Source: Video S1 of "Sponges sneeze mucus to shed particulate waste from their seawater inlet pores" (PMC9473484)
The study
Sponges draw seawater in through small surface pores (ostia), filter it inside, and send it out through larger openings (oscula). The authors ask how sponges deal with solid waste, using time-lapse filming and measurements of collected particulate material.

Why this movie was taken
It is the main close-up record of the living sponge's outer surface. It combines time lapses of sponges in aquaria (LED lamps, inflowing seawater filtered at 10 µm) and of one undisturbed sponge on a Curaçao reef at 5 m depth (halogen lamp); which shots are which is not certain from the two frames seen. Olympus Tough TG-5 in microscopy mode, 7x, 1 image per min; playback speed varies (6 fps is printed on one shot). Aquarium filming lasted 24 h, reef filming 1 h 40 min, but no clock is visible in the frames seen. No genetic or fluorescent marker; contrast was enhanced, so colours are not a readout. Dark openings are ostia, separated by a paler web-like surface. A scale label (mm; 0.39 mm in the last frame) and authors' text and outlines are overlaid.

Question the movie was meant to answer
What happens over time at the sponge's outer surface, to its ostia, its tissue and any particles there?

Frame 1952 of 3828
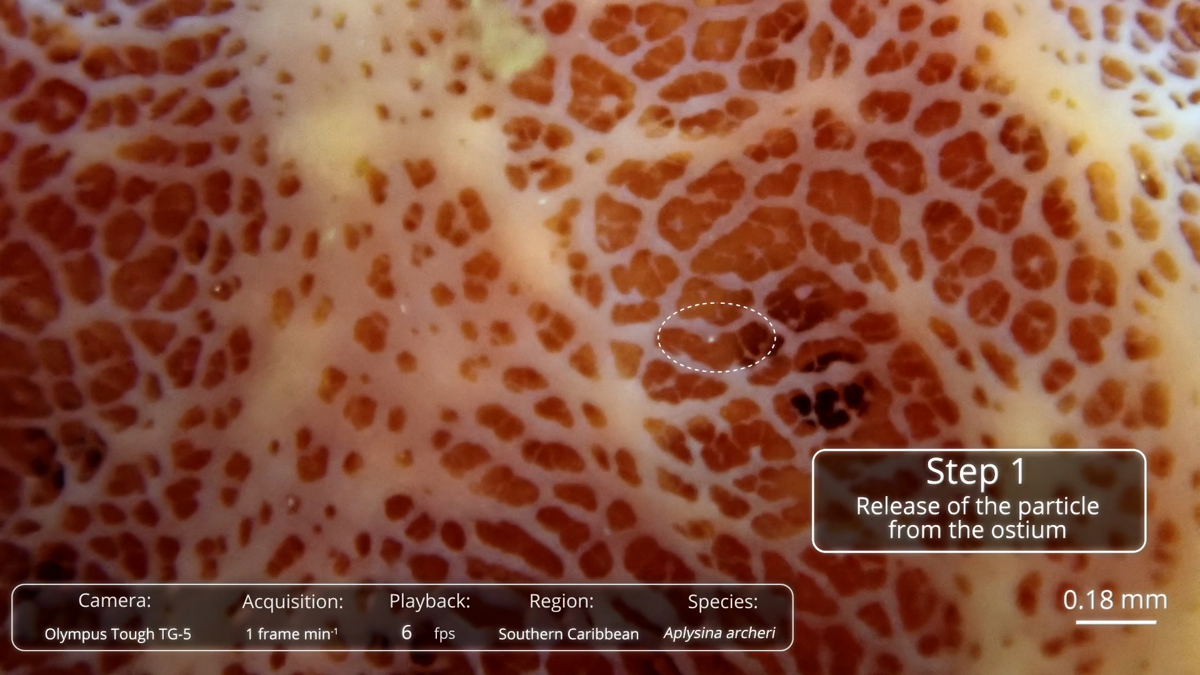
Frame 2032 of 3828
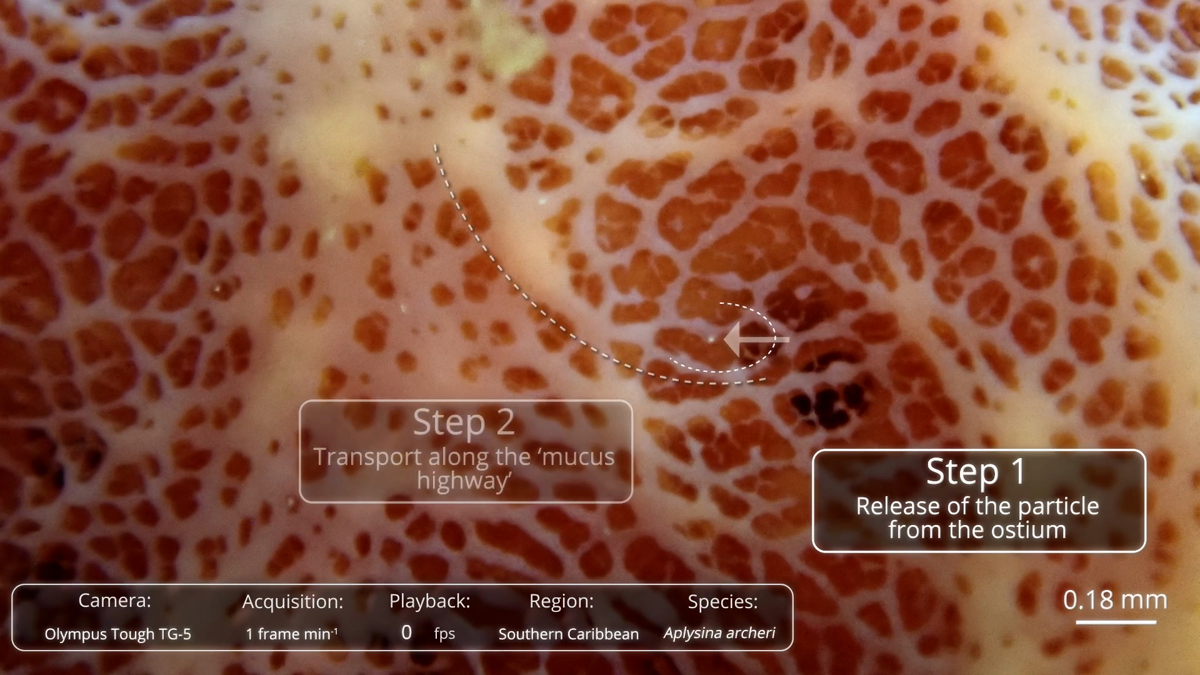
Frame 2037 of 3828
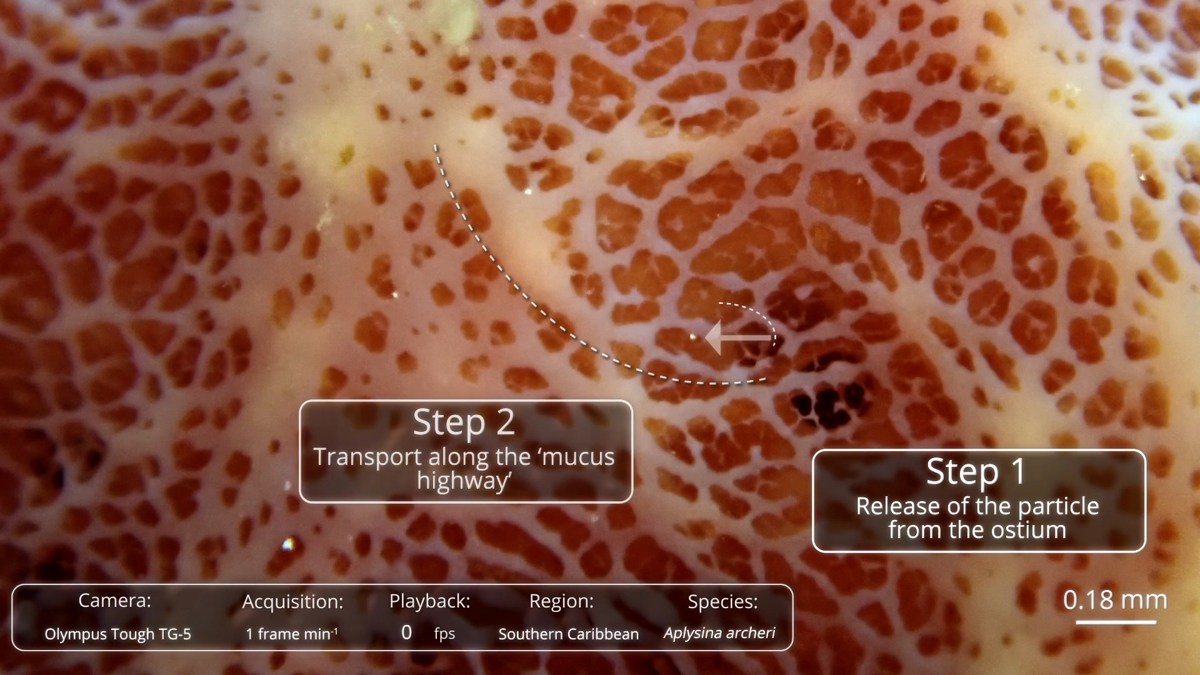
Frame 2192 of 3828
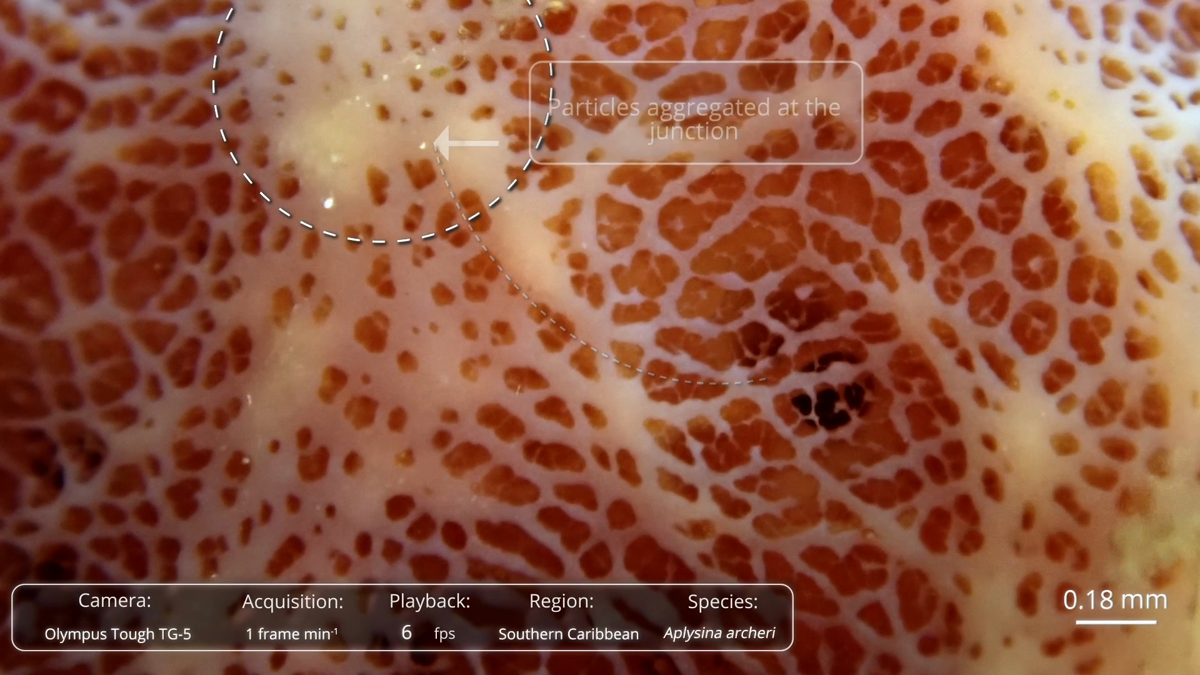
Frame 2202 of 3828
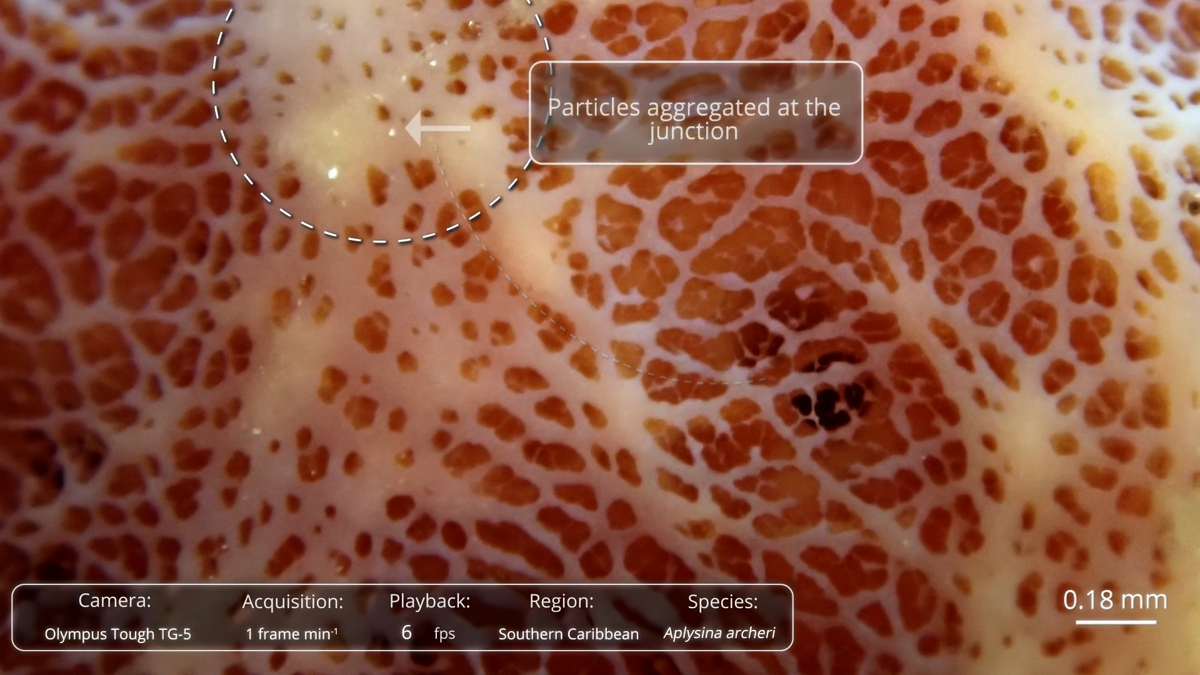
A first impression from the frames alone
A grain appears at an incurrent pore and leaves along the outer surface, against the expected inflow. Seen: a small speck is absent from the outlined ostium at 1917 and present from 1952. It has moved off the pore by 2037 and lies on the pale ridge by 2079 and at the junction by 2187-2192, with the ostia open throughout. Known: ostia are inlets and waste is classically thought to leave through the oscula. Inference: inhalant pores also serve as waste exits while open, so something must move a grain outward against or beside suction. An origin inside the canal is not seen, and a grain that landed on the pore could follow the same path.

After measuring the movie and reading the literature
Sponge grain leaves via an intake pore
A speck that first shows up within the outline of a living sponge's water-intake pore creeps across the surface to a waste-collecting ridge; this is real, is what the source paper reports and labels in this movie, and does not by itself show that the speck came from inside.

Sponges take water in through ostia and release it through oscula, so a grain leaving by an ostium would run against expectation. Two tests the stronger claim needs, a view below the surface and flow at that ostium, cannot be made on this top view at one image per minute.

The observation holds for the one grain featured (1 of 1). The outlined ostium is empty through frame 1947 and holds a bright speck at 1954: signal 85 against a maximum of 8 in 38 grain-free frames. The speck crosses the pore edge and other open pores to the pale ridge and reaches the junction by 2192-2199, 392 pixels in all. Image drift is at most half a pixel. The stay from 1954 to 2031 is a playback freeze. Ostia stay open; the same measure falls clearly during the sneeze. A second speck follows the first steps of this route. Later in the shot, 18 of 20 distant tracks approach the junction and two recede. In the reef shot a grain is absent at 3228, in a small pore at 3235 and on the web at 3242; but another in a pore at 3221 is gone at 3228, fate unknown. Neither of two other movies tests pore exit.

The interpretation is partly supported. Travel along the surface away from an open inlet pore is seen. Origin inside the canal, movement against a live inflow, and mucus as the carrier are not tested here. My indirect tests did not help the claim: first detections follow ostium area (9 of 12 against 71%; 5 of 12 against 53% with a stricter mask), and the dim first image, seen in 8 of 9 ostium starts, also occurs in 3 of 3 web starts, so it is a threshold effect. Inflow was filtered at 10 µm, yet control bowls still gathered 25 mg a day. Pumping was measured only at the osculum. I put an inside origin for this grain at about 60%, and capture of an outside grain at 30-35%.

The finding is not new. It is the title result of PMC9473484, which tracks 134 particles "from first appearance at the ostium", draws their paths in Fig. 1C and 1H, and labels this very grain as Step 1 and Step 2. The authors too call the internal route a hypothesis. PMC12626907 repeats that the mechanism is unknown and suggests crawling-like transport. What is left is the reader's own test: fast side views with beads and local flow tracers.

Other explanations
1. Outside grain settles on or is drawn to the pore, is held in surface mucus and carried off: about 30-35%. For: first detections follow area, controls show 25 mg/day of debris in the tank, grains pass over open pores unswallowed (48 of 106 in-transit points were over ostia by the lenient mask), and the 3221 grain could be one landing and being swallowed or swept off. Against: 10 µm-filtered inflow, two specks in succession from one ostium. Not excluded.
2. Local pumping stopped or reversed at that pore: about 10%, compatible with either origin. Open ostia do not prove inflow; dye was measured only at the osculum.
3. Drift, focus, overlay or splice artefact: under 2%; registration at most 0.5 px and the null at 7.9.
4. Ambient current: under 5%; tracks from several sides converge, though 2 of 20 recede.
5. A small animal walking: about 3%; not excluded at 1 image per minute.

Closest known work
Nearest: PMC9473484, opened: same grain, same movie, same claim. Nothing is left as new except the caution that this footage does not establish origin. PMC12626907, passages opened: cites the surface transport, says how it occurs is unknown and suggests pseudopodial walking; its own data are ciliary transport in Oscarella. PMC5694653, passages opened: Ianthella basta uses mucus and pore exclusion and expels internal sediment, which its authors attribute to the exhalant system; differs in exit. PMC3890488, abstract opening seen only: sensory organ in sponges; different subject.

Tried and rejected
Minimum-channel grain detector, swamped by overlay and texture; replaced by blue high-pass. Enrichment of first detections over ostia: none at any mask. Dimness at first appearance as evidence of depth: dropped, because 8 of 9 ostium starts and 3 of 3 web starts are both dimmer, so detection threshold explains it. Last detections outside the junction: 5 of 10 over ostia, too few and mostly possible tracking losses. Apparent dwell 1954-2031: playback freeze. Speed comparison with the paper: not pursued because scales seem to disagree. Five searches beyond the source paper found no closer report.

